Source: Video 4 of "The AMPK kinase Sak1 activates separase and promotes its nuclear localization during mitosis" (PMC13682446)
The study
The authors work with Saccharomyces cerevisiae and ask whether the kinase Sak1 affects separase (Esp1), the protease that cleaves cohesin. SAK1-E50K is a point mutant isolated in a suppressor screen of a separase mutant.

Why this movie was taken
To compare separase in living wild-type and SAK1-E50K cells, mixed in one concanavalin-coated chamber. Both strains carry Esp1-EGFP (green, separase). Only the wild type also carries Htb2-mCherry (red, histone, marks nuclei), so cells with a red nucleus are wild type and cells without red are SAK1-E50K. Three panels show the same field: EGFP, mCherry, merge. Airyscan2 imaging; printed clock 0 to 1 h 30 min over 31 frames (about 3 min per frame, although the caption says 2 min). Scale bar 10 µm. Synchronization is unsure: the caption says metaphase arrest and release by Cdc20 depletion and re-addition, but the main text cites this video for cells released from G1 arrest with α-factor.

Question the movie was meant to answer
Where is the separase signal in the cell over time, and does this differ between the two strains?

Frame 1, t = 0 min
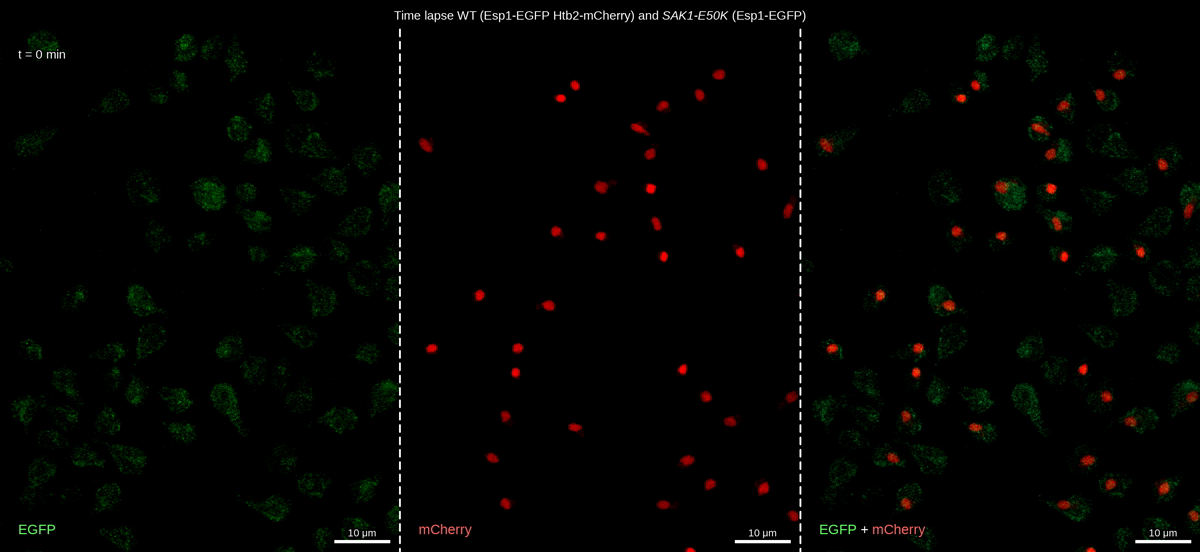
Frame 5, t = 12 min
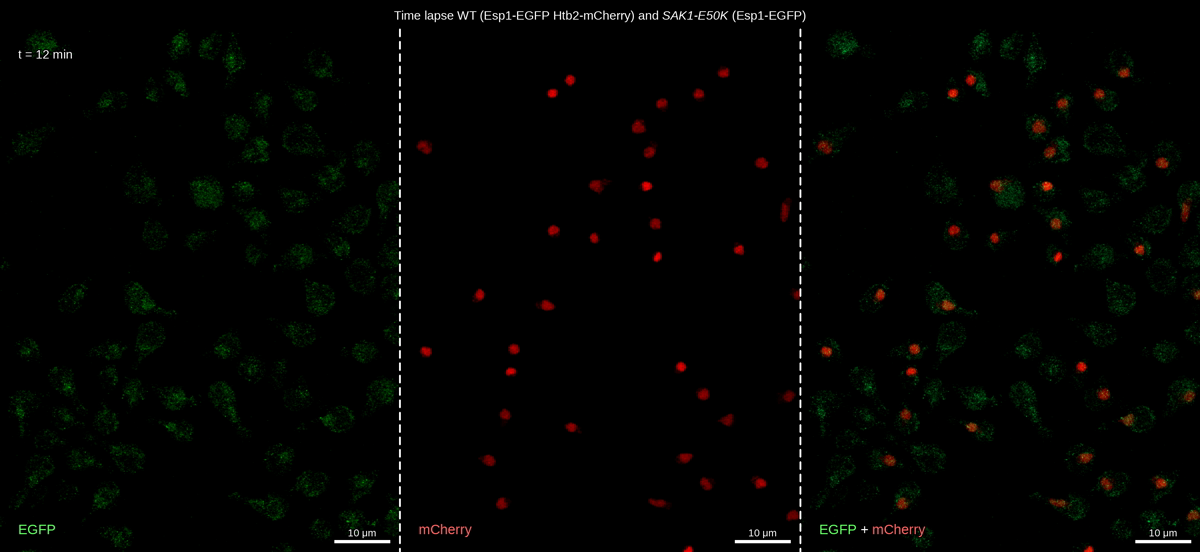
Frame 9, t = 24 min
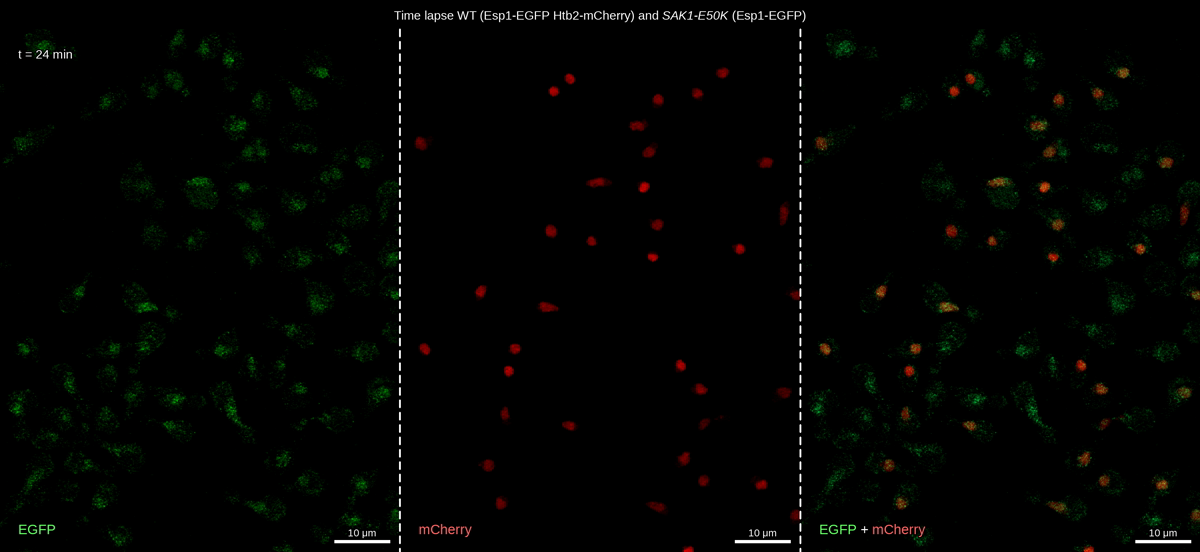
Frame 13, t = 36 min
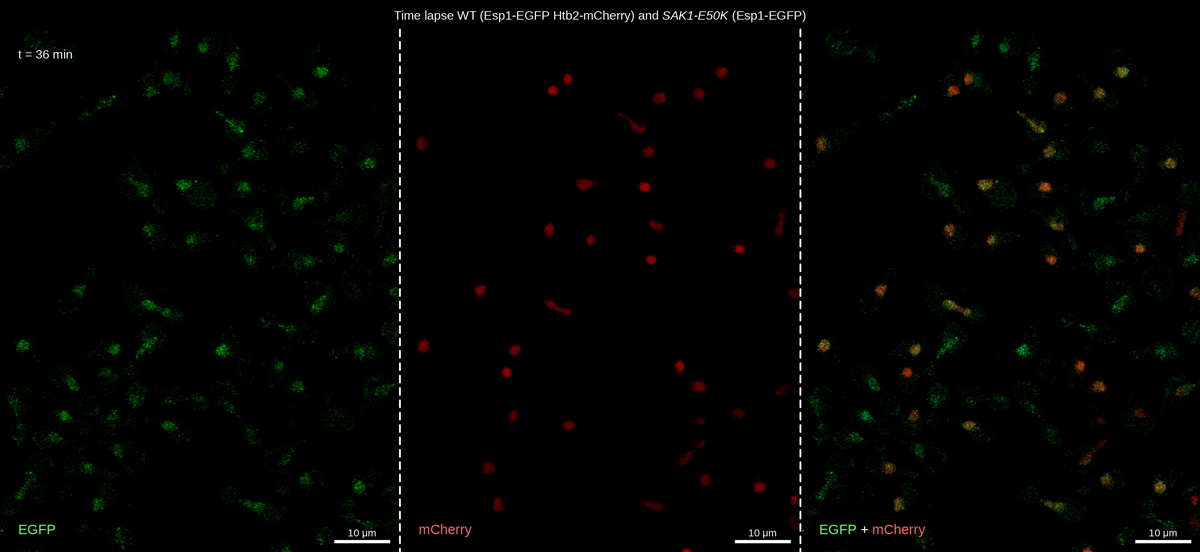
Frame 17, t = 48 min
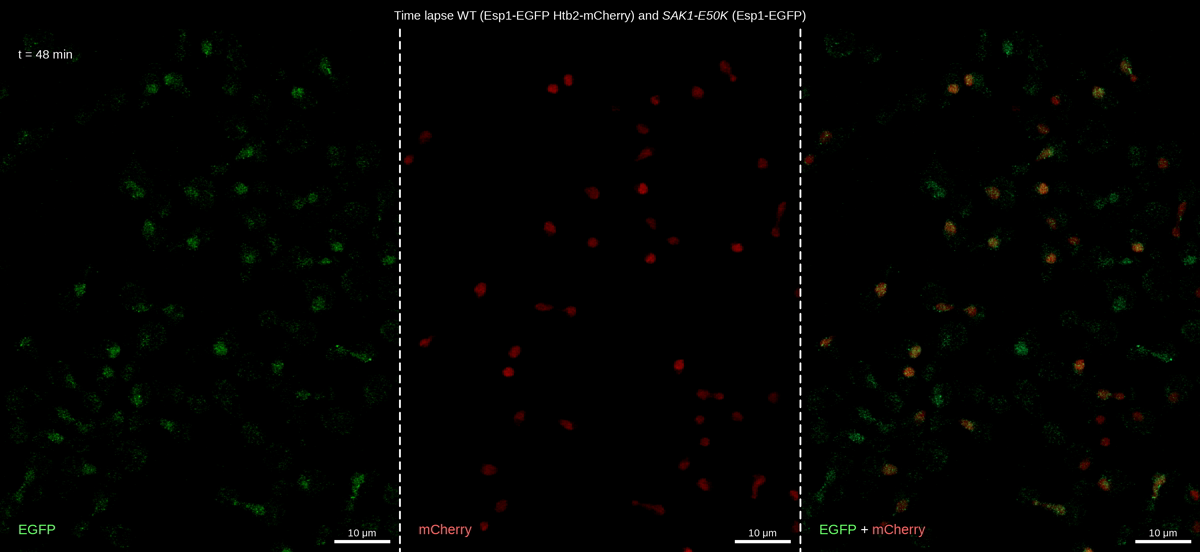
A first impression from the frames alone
Cell size and cytoplasmic separase at the start seem to predict when a wild-type cell divides, and may confound the strain difference. Seen: several wild-type nuclei that divide late or not at all (about 1 h to after 1 h 30 min) are compact, Htb2-bright nuclei at 0 min with hardly any visible cytoplasmic separase around them. Several that divide early (about 30 to 48 min) sit in cells with an obvious grainy cytoplasm or a tapered body. Many recognizable SAK1-E50K cells at 0 min are of this second kind. Established: budding yeast passes Start in a size-dependent way, and small daughters are late. Inference: the earlier separase loss in mutants could come from a larger or more advanced starting population rather than from altered separase control. Mutants are recognized only by EGFP, so small faint mutants may also be undercounted.

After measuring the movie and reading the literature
Small normal yeast cells divide late after release
In this film 11 of the 13 smallest normal yeast cells finished dividing late against 2 of 18 larger ones, and because the mutant cells started larger, size may account for some, but apparently not all, of their head start.

Wild-type cells released from G1 arrest do not reach anaphase together. The reader suggested that starting size and cytoplasmic separase foretell when each divides, and that the mutants may simply begin ahead. First, what could not be tested: there is no brightfield, so bud emergence and true volume are unknown; the histone tag is in one strain only; and Fig. 6 could not be viewed. The cause below is inference.

The size half is right. I outlined cells on early EGFP and read when nuclear separase vanished. Of 13 wild-type cells under 19 µm2, 11 were late (60 min or more); of 18 larger ones, 2 were. The rank correlation is -0.67, and -0.69 with hand-read anaphase. Nuclear area, which does not depend on EGFP, gives -0.69; field position does not matter. Above 19 µm2 size no longer predicts timing. In Video 5, another G1 release, 4 of 4 small wild-type cells were late against 1 of 10 larger.

The other half fails. Cytoplasmic separase adds nothing once size is fixed; graininess and taper predict nothing. Faint mutants are unlikely to be widely missed: the EGFP outline caught all 35 red-marked wild-type cells.

Does size bias the strain comparison? In clock time, partly. Mutants start about a third larger (25.9 v 19.5 µm2, 24 v 31 cells). Their lead in separase loss, 12.7 +/- 4.7 min, falls to 5-6 min when area enters a model. But permuting strain within size bins leaves 8-10 min (p 0.03-0.05). So size is not the whole story, and the two methods disagree on its share. The gap is clearest in small cells, where 2 of 5 mutants against 11 of 13 wild type were late. Mutants do not import separase earlier.

The paper does not mention size in the passages read, and it does not rest on clock time: it reports nuclear entry relative to anaphase in 15 cells. In my traces nuclear stay is shorter in mutants and in larger wild-type cells. That is opposite to the paper's longer mutant stay, but my measure is coarse and threshold-dependent, so I do not press it.

Small yeast waiting longer before Start is known (PMC2756959), as is a small-bud delay before anaphase (PMC6085122). What is left is a caution about this mixed-strain movie, plus a weak lead that SAK1-E50K blunts the small-cell delay, resting on five small mutants. Brightfield volumes, bud scoring and swapped tags would settle both.

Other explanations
1. Measured size is only EGFP brightness. Against: Htb2 nuclear area and relative-threshold area give the same rho. Under 5%.
2. Cytoplasmic separase itself sets timing. Against: no effect once area is fixed. For: Video 5 cytoplasmic EGFP -0.77, n=14, but inseparable from size there. About 5%.
3. Field position or focus. Against: loss time unrelated to x or y. Focus untested. About 5%.
4. SAK1-E50K weakens size dependence. For: mutant rho -0.08 (Fisher difference p 0.013); restricted to cells under 25 µm2, WT -0.76 (n=25) v mutant -0.05 (n=11); small cells late 11/13 v 2/5. Against: only five small mutants, area is EGFP-based with no nuclear check in mutants, WT above 19 µm2 is flat too. About 15%.
5. Unequal α-factor arrest or culture age, not genotype, makes mutants larger. For: a crude look at Video 2 shows no size gap (37.4 v 36.3 µm2, 21 v 11 objects, p 0.61); different strains and arrest, so weak. About 55%, compatible with the main explanation.
6. The mCherry tag slows small WT cells. Untested; tag in one strain only.

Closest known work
PMC2756959 (Di Talia 2009, opened at passages), nearest: smaller cells spend longer before Start, daughters more so. Same: small cells late. Differs: unperturbed growth, no α-factor release, no separase.
PMC6085122 (Garmendia-Torres 2018, opened at passages): HTB2-timed single cells; birth size against G1 in daughters, and small buds delay anaphase. Same: either could delay small cells. Differs: no separase, no strain mixing.
PMC6303054 (opened at passages): bud duration is size-invariant in enlarged cells; compatible with the flat part above 19 µm2.
PMC5880407 (abstract only): Cdk1 and Esp1, no size analysis seen.
Left as new: only that this mixed-strain movie carries a size imbalance overlapping the strain comparison. Eight searches found no report on SAK1-E50K and size.

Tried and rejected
Cytoplasmic EGFP, graininess and taper as predictors: rejected.
Undercounting of faint mutants: not supported.
Earlier import in mutants: not seen at four half-rise fractions (p 0.13-0.25) or within size strata (33 v 30 and 21 v 21 min, p 0.77 in both).
Full confounding by size: a residual mutant lead of 8-10 min survives stratification.
'Mutant flatness is only a range effect', my earlier view: weakened, because under 25 µm2 WT still gives -0.76 and mutants -0.05 (n=11).
Longer nuclear stay in mutants, as Fig. 6C reports: not reproduced. Import-to-loss was shorter in mutants (19.5 v 30 min, p 0.002; uncensored 18 v 30; small cells 21 v 42, p 0.004; larger 18 v 25.5, p 0.19). It falls with WT size (-0.55; -0.38, p 0.05 uncensored). Not pressed: whole-cell EGFP, anaphase included, threshold-dependent import.
Loss or import times of four mutants were set by eye after the automatic call failed.

